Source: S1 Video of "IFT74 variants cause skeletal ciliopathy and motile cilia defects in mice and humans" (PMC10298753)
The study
The authors study people and mice carrying variants in IFT74, a subunit of the intraflagellar transport complex IFT-B, which carries material such as tubulin into cilia. They examine patients' airway cells, mouse alleles and protein binding in vitro.

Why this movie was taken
Individual 1.II.1 is a girl homozygous for a deletion of IFT74 exon 2, the first coding exon. She has a skeletal dysplasia and recurrent respiratory infections, so nasal brush biopsies were taken. This is live video microscopy of her respiratory epithelium immediately after collection, before any culture. Other videos in the set show her brother's cells and a control. One panel, greyscale-looking transmitted light; no fluorescent marker is mentioned. A cluster of cells lies near the centre. The printed bar reads 200.00 um and a label reads "Length : 7.86 um"; neither is explained, and the bar looks too large for airway cells, so the scale is doubtful. No clock is printed; frame interval and duration are not given. Only about a third of the frames are distinct.

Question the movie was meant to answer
Are cilia visible on these freshly collected cells, and what movement, if any, do they show?

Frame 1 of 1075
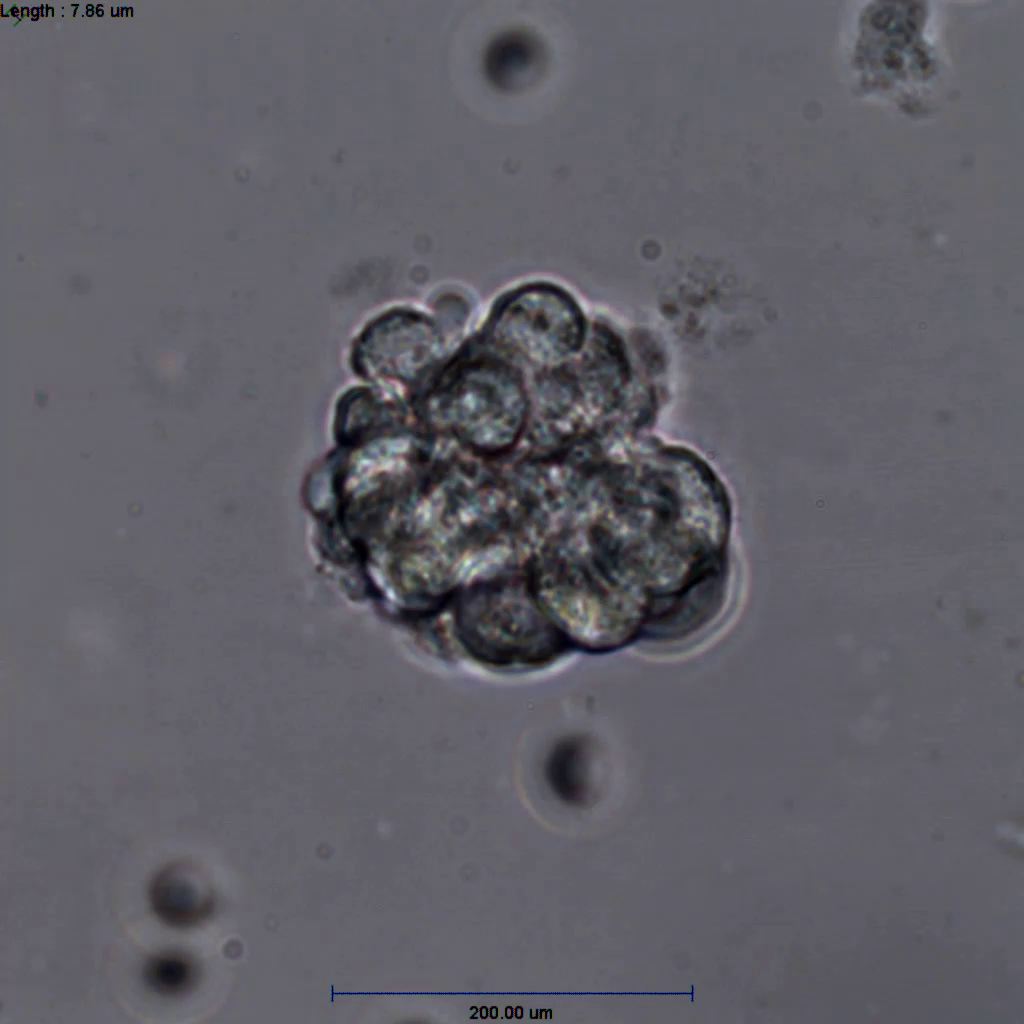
This is a cluster of nasal epithelial cells just brushed from a girl lacking IFT74 exon 2, and the question is whether her multiciliated cells carry cilia and beat them. In healthy airway, each such cell bears a couple of hundred apical cilia, roughly 6-7 µm long, whose dynein-driven strokes, around ten or more per second, sweep mucus out of the airways. Cilia are built at their tips from tubulin delivered by IFT; in other work IFT74 pairs with IFT81 in IFT-B to bind that tubulin. Losing the first coding exon could leave a shortened protein with weakened cargo binding, so cilia might be sparse, short or absent while any that form might still beat.

At this moment the cells still adhere to one another, but many have rounded up and bulge from the cluster, probably because brushing freed them from their neighbours and matrix. Their granular cytoplasm is enclosed by smooth, refractile borders, and I see no convincing fringe of cilia along the free edges. Isolated round bodies nearby are probably single detached cells, out of focus. One still cannot reveal beating, and fast-moving, short or out-of-focus cilia could escape detection, as could those on surfaces facing away, or the cluster may simply contain few multiciliated cells.

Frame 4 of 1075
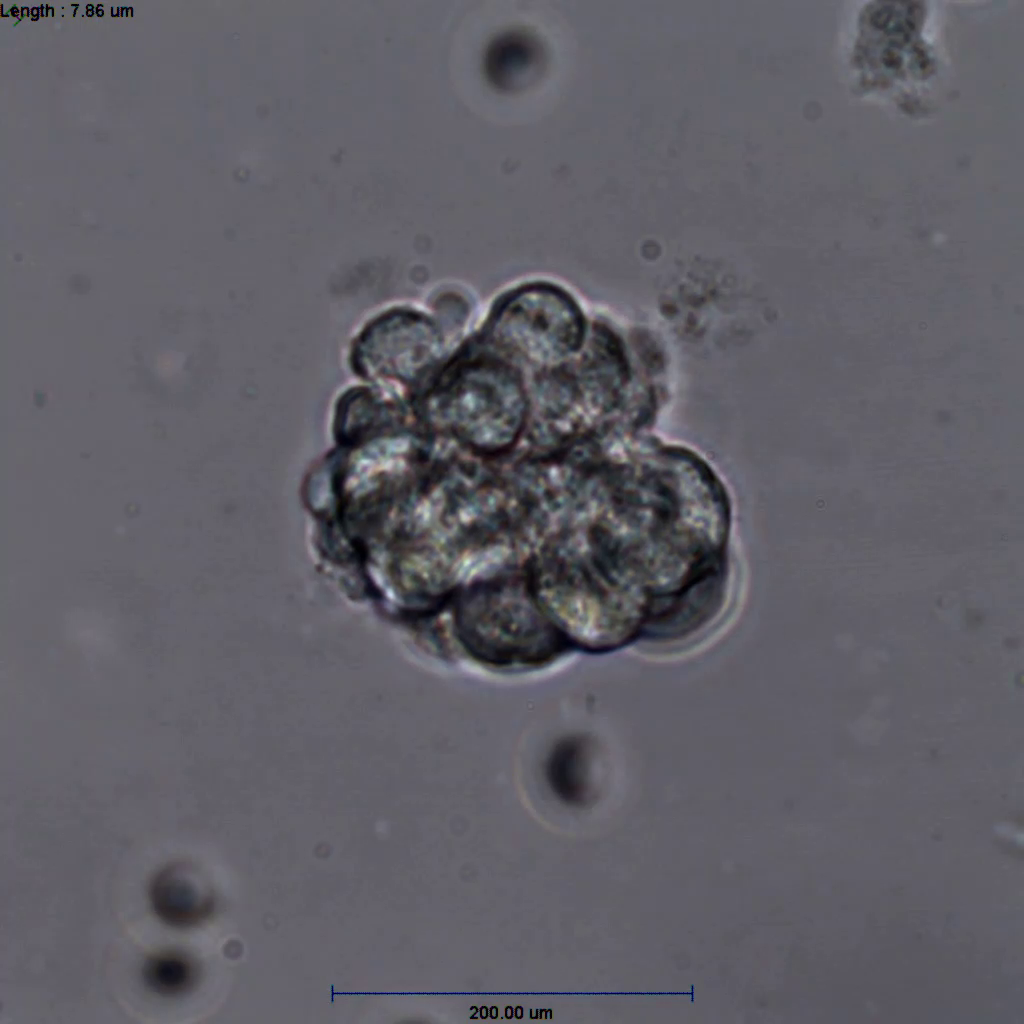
One cell may already be moving cilia: just outside the free border of the large rounded cell on the cluster's flank, beside the smooth pale dome, very faint short strands stand out from the cell and differ slightly between exposures. They are close to the limit of contrast, and with so few exposures they could still be compression flicker, so this is a site to watch. No such strands show along the other free borders.

The cluster as a whole is mechanically quiet. In healthy nasal brushings, coordinated beating often rocks or spins a detached cluster and drives currents that carry debris past it. Here the cluster neither turns nor drifts, and the loose cells beside it stay in place. That fits most cells having absent, very short or immotile cilia, but the frame spacing is unknown, a cluster resting on the glass would resist rocking, and a few short beating cilia might move too little fluid to notice.

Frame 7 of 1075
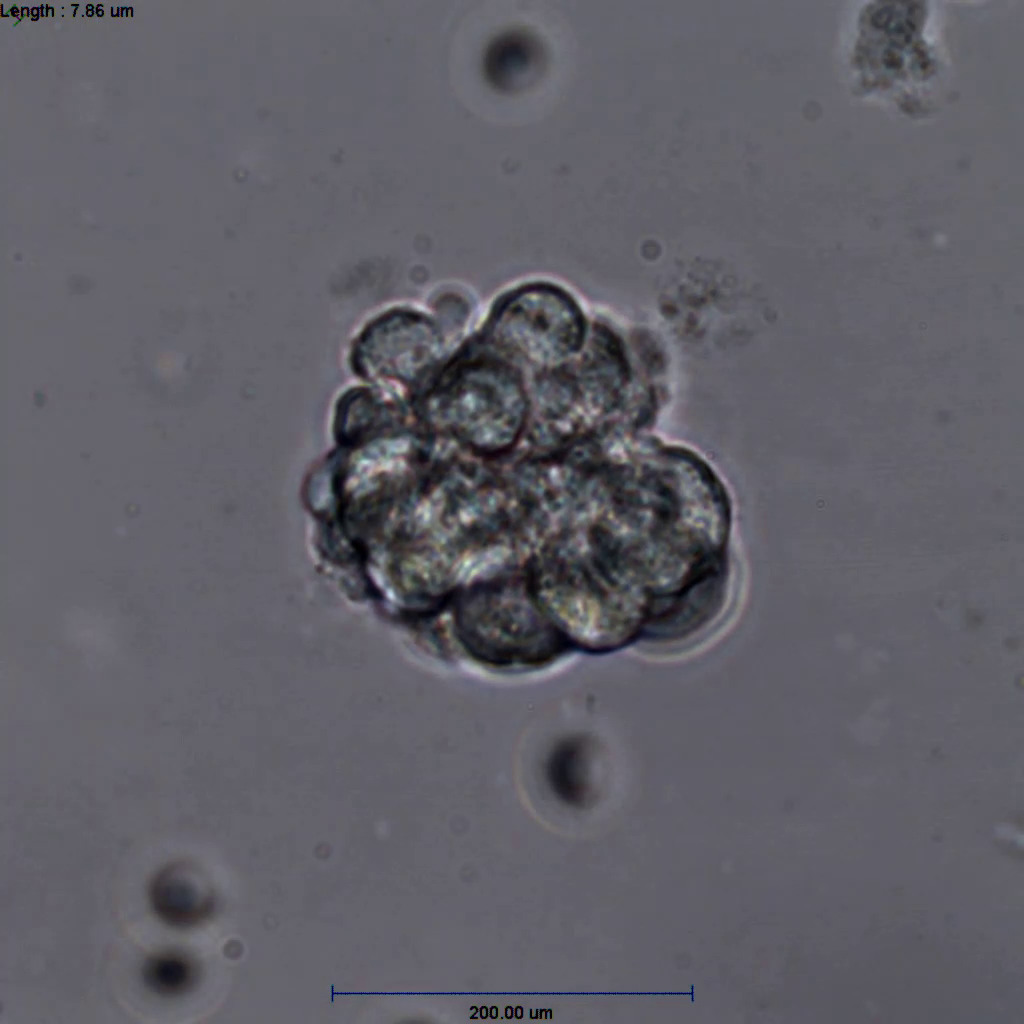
The faint strands on the free border of the large flank cell have changed again: a spot that was dark beside a strand is now light, as it would be if the strand had tilted along the border. Cilia bending under axonemal dynein would do this, whereas a fold in the membrane would not, but one reversal is not yet a beat.

Other cells stay quiet, with smooth free borders and neighbouring loose cells and debris that are not carried along. The coarser streaks that lie among the lower cells, where a tuft might be suspected, keep their position, spacing and orientation, so they are more likely folds or overlapping cell borders. Any ciliary activity is therefore confined to one border and produces no net displacement of the cluster or its surroundings.

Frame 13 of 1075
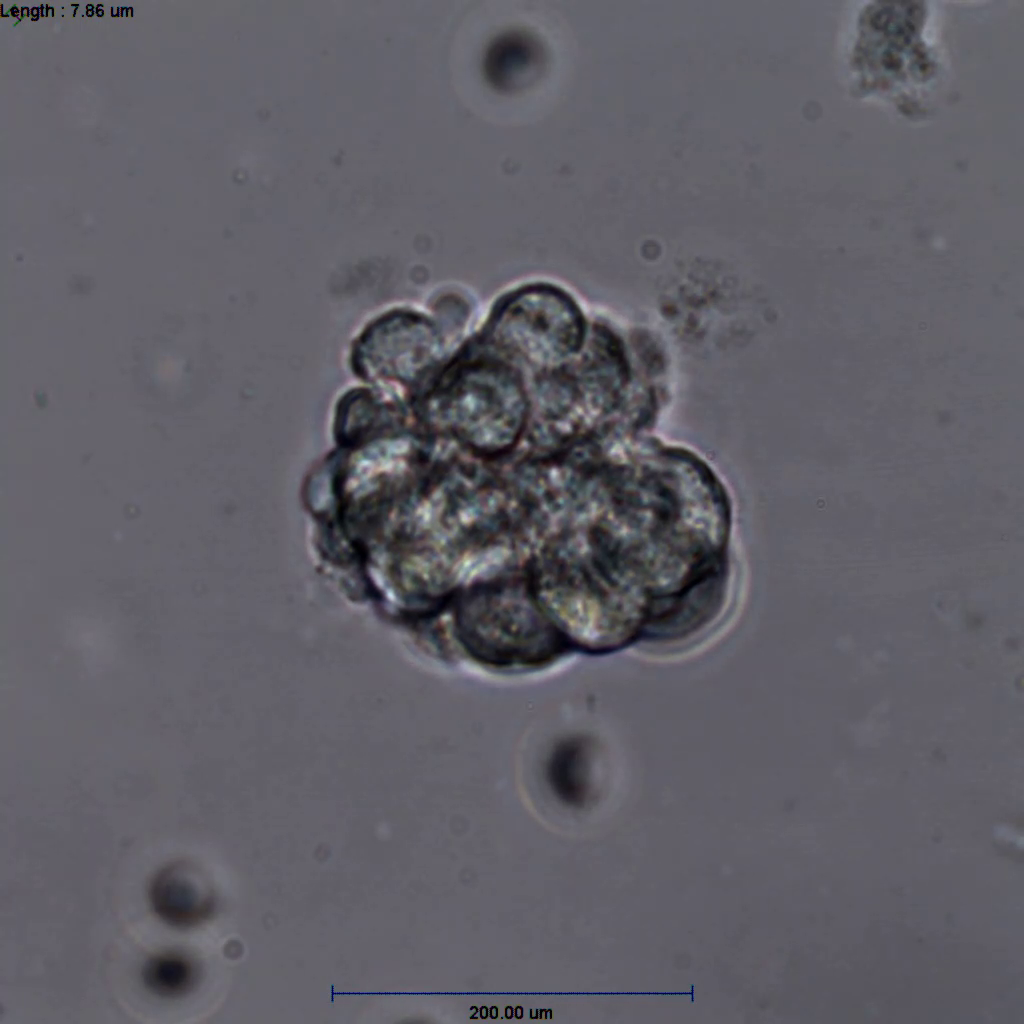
The large flank cell is probably beating a few cilia. The strands on its free border held one position over the exposures just after frame 7 and have now swung back, so over these frames the same spots have gone from dark to light to dark. They project like short bristles, standing off the cell surface, and alternate from light to dark side by side, which fits short cilia tilting to and fro along the border.

The strands reach only a short way past the bright rim, which hides their bases, so their true length is uncertain; short cilia would fit weak tubulin delivery by IFT-B, though that cause is a guess. The other borders stay bare, the streaks among the lower cells keep their shape and spacing, and the cluster and debris show no sustained displacement. The rounded shapes leave it unclear which of the quiet cells were multiciliated, so their lack of visible cilia cannot be assigned to failed assembly.

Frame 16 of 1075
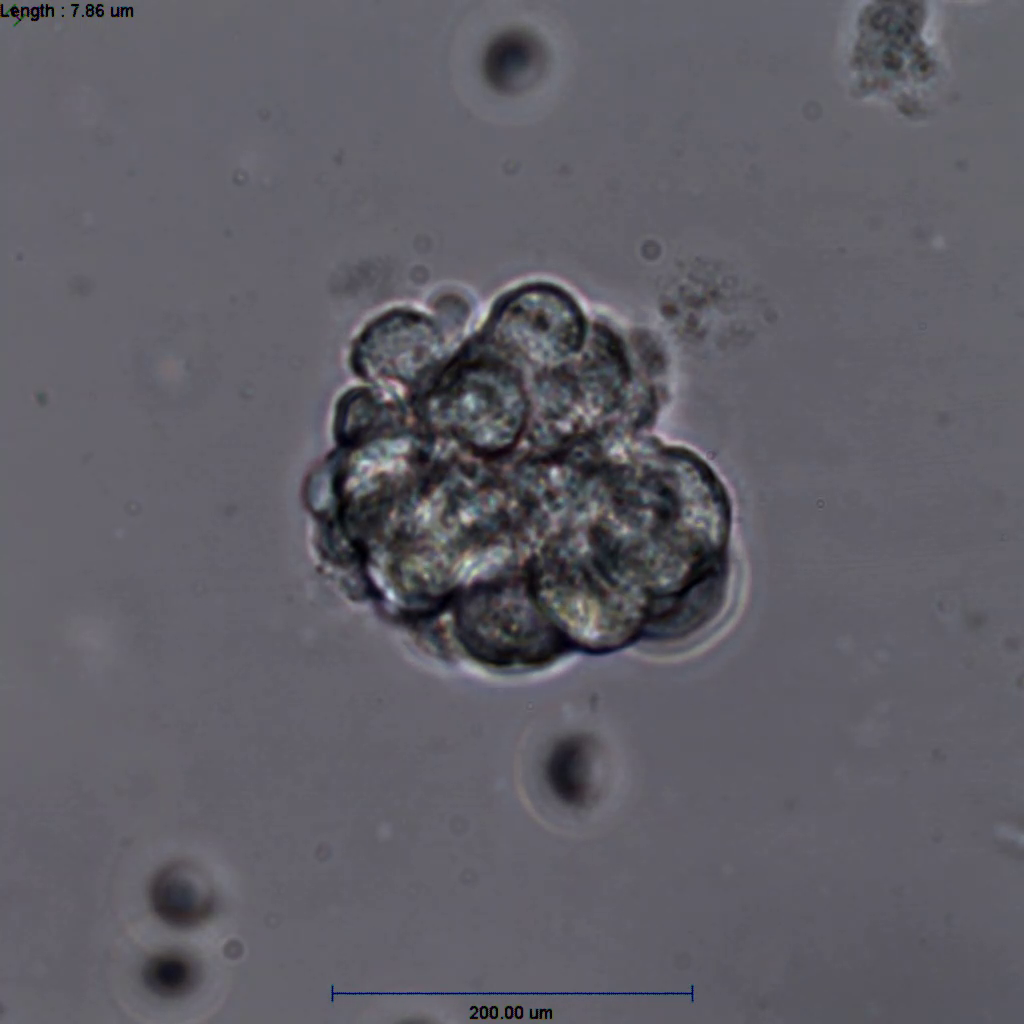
The strands on the large flank cell continue to change position, so the probable beat goes on, while the rest of the cluster keeps its shape, its attachments and its bare borders. The streaks among the lower cells hold their arrangement and look increasingly like fixed structure.

The beat does no detectable work on the fluid: the detached cells and the debris stay almost where they were. Suspended specks would be the most sensitive test, because even a modest tuft should swirl those nearby, but several ring-shaped specks by the cluster hold the same place in the image and are probably dust on the optics, so their stillness says nothing about flow. This adds little about why the other cells are quiet: their cilia could be absent, too short to clear the refractile rim, or motionless.

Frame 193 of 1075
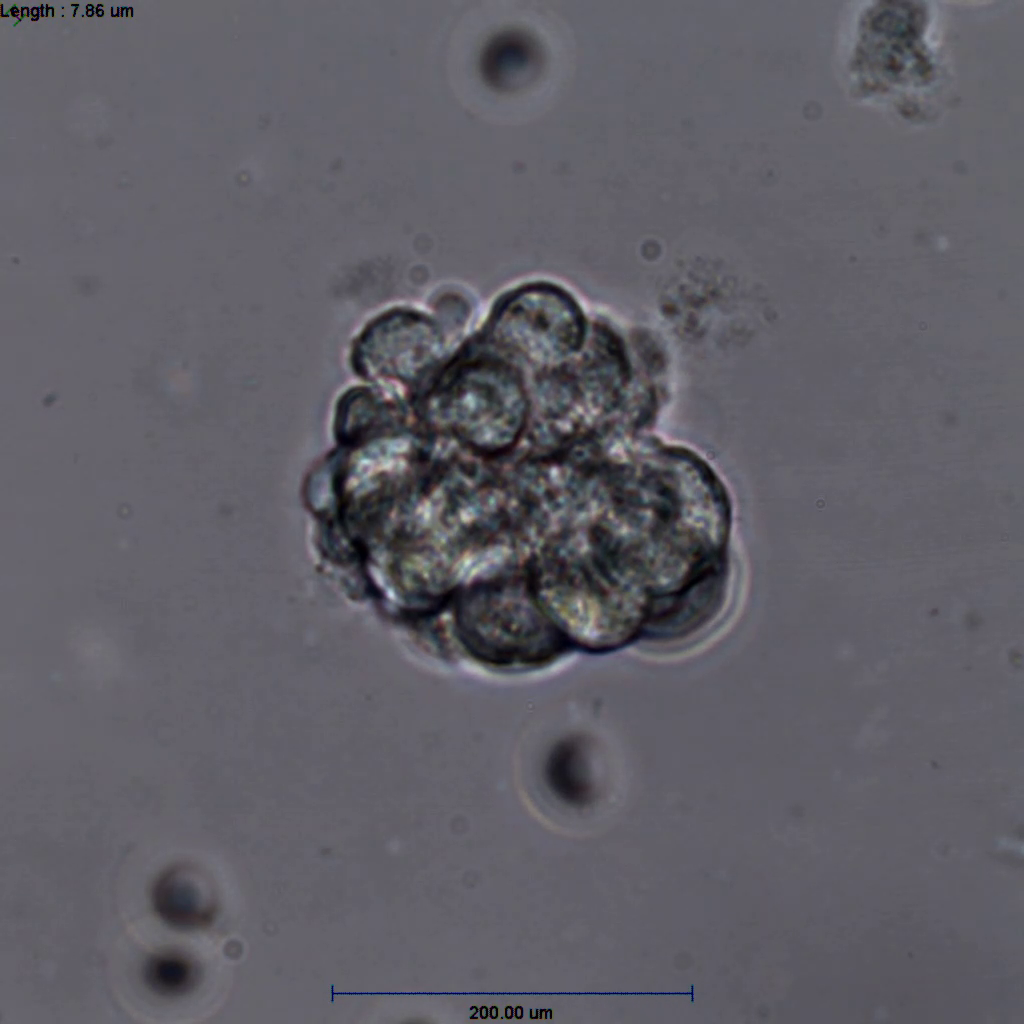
The large flank cell is beating its cilia rhythmically. Over this longer interval the strands along its free border swing to and fro about once every ten to eleven frames, and the rhythm is strong there and absent from the other borders. Such a regular, confined oscillation is expected of dynein-driven bending and not of Brownian motion, so this cell is alive and supplying ATP. It cannot be turned into beats per second: no frame interval is given, and with only about a third of the frames distinct a faster beat could be undersampled.

The cluster itself trembles by less than half a pixel, largely in step with a distant clump, which is vibration of the mount; the ciliary rhythm does not follow that tremble. The streaks among the lower cells are unchanged. Several small specks have shifted slightly, many toward the same side, while others hardly moved, which fits Brownian motion plus slow drift. I see no swirl or stream, so these few short strokes transport nothing detectable, and no swelling or new blebs appear.

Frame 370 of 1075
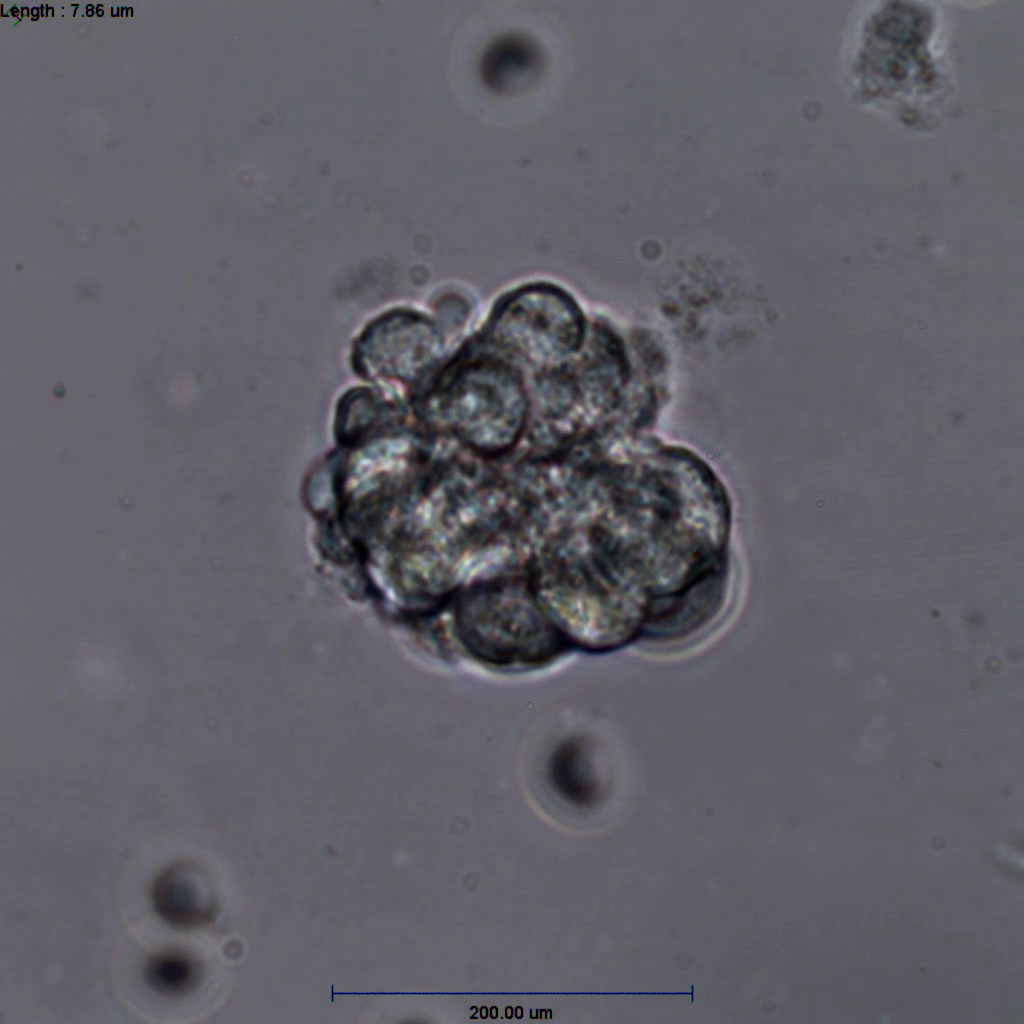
The flank cell keeps beating at the same pace, with strands on its free border still swinging about once every ten to eleven frames. No other part of the cluster has joined in. A beat that persists in one cell while its neighbours stay silent shows that conditions in the dish allow dynein to work, so the quiet cells are not simply all starved of ATP by a failing sample; they may lack cilia, carry ones too short to see, or not be multiciliated.

The streaks among the lower cells flicker slightly in sharpness, but neighbouring granular cytoplasm flickers as much, so this is compression and not a tuft. The cluster remains in place. The detached cell below it and the clump farther off have shifted only slightly toward the same side, which fits slow drift rather than ciliary flow.

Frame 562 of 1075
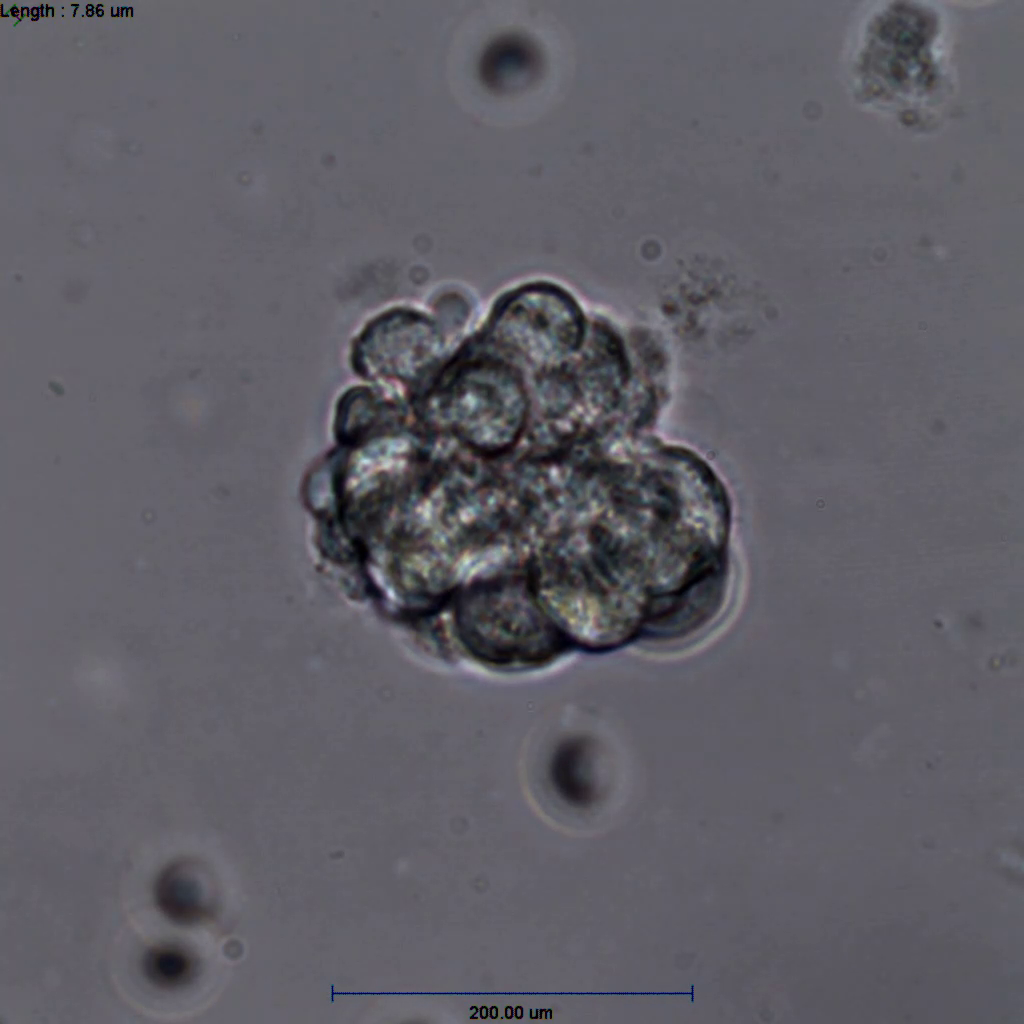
The flank cell's cilia are still active, again swinging once in about eleven frames along the same stretch of free border. Different parts of that stretch share the rhythm without keeping a fixed phase with one another, as far as such faint signals allow. In healthy airway, neighbouring cilia are coupled through the fluid and beat in waves; short cilia spaced far apart would couple weakly, which could explain a lack of coordination, though that is a guess.

The remaining visible borders stay bare, the streaks among the lower cells are fixed, and the cluster has neither turned nor travelled. Its surroundings are not being pumped: the two loose cells far from the cluster have shifted only slightly, the detached cell just below it has barely moved, and a couple of small rod-like specks have turned nearly in place, as Brownian tumbling would do. Motile but few and short cilia would suggest that assembly is limiting more than dynein, which this movie cannot test.

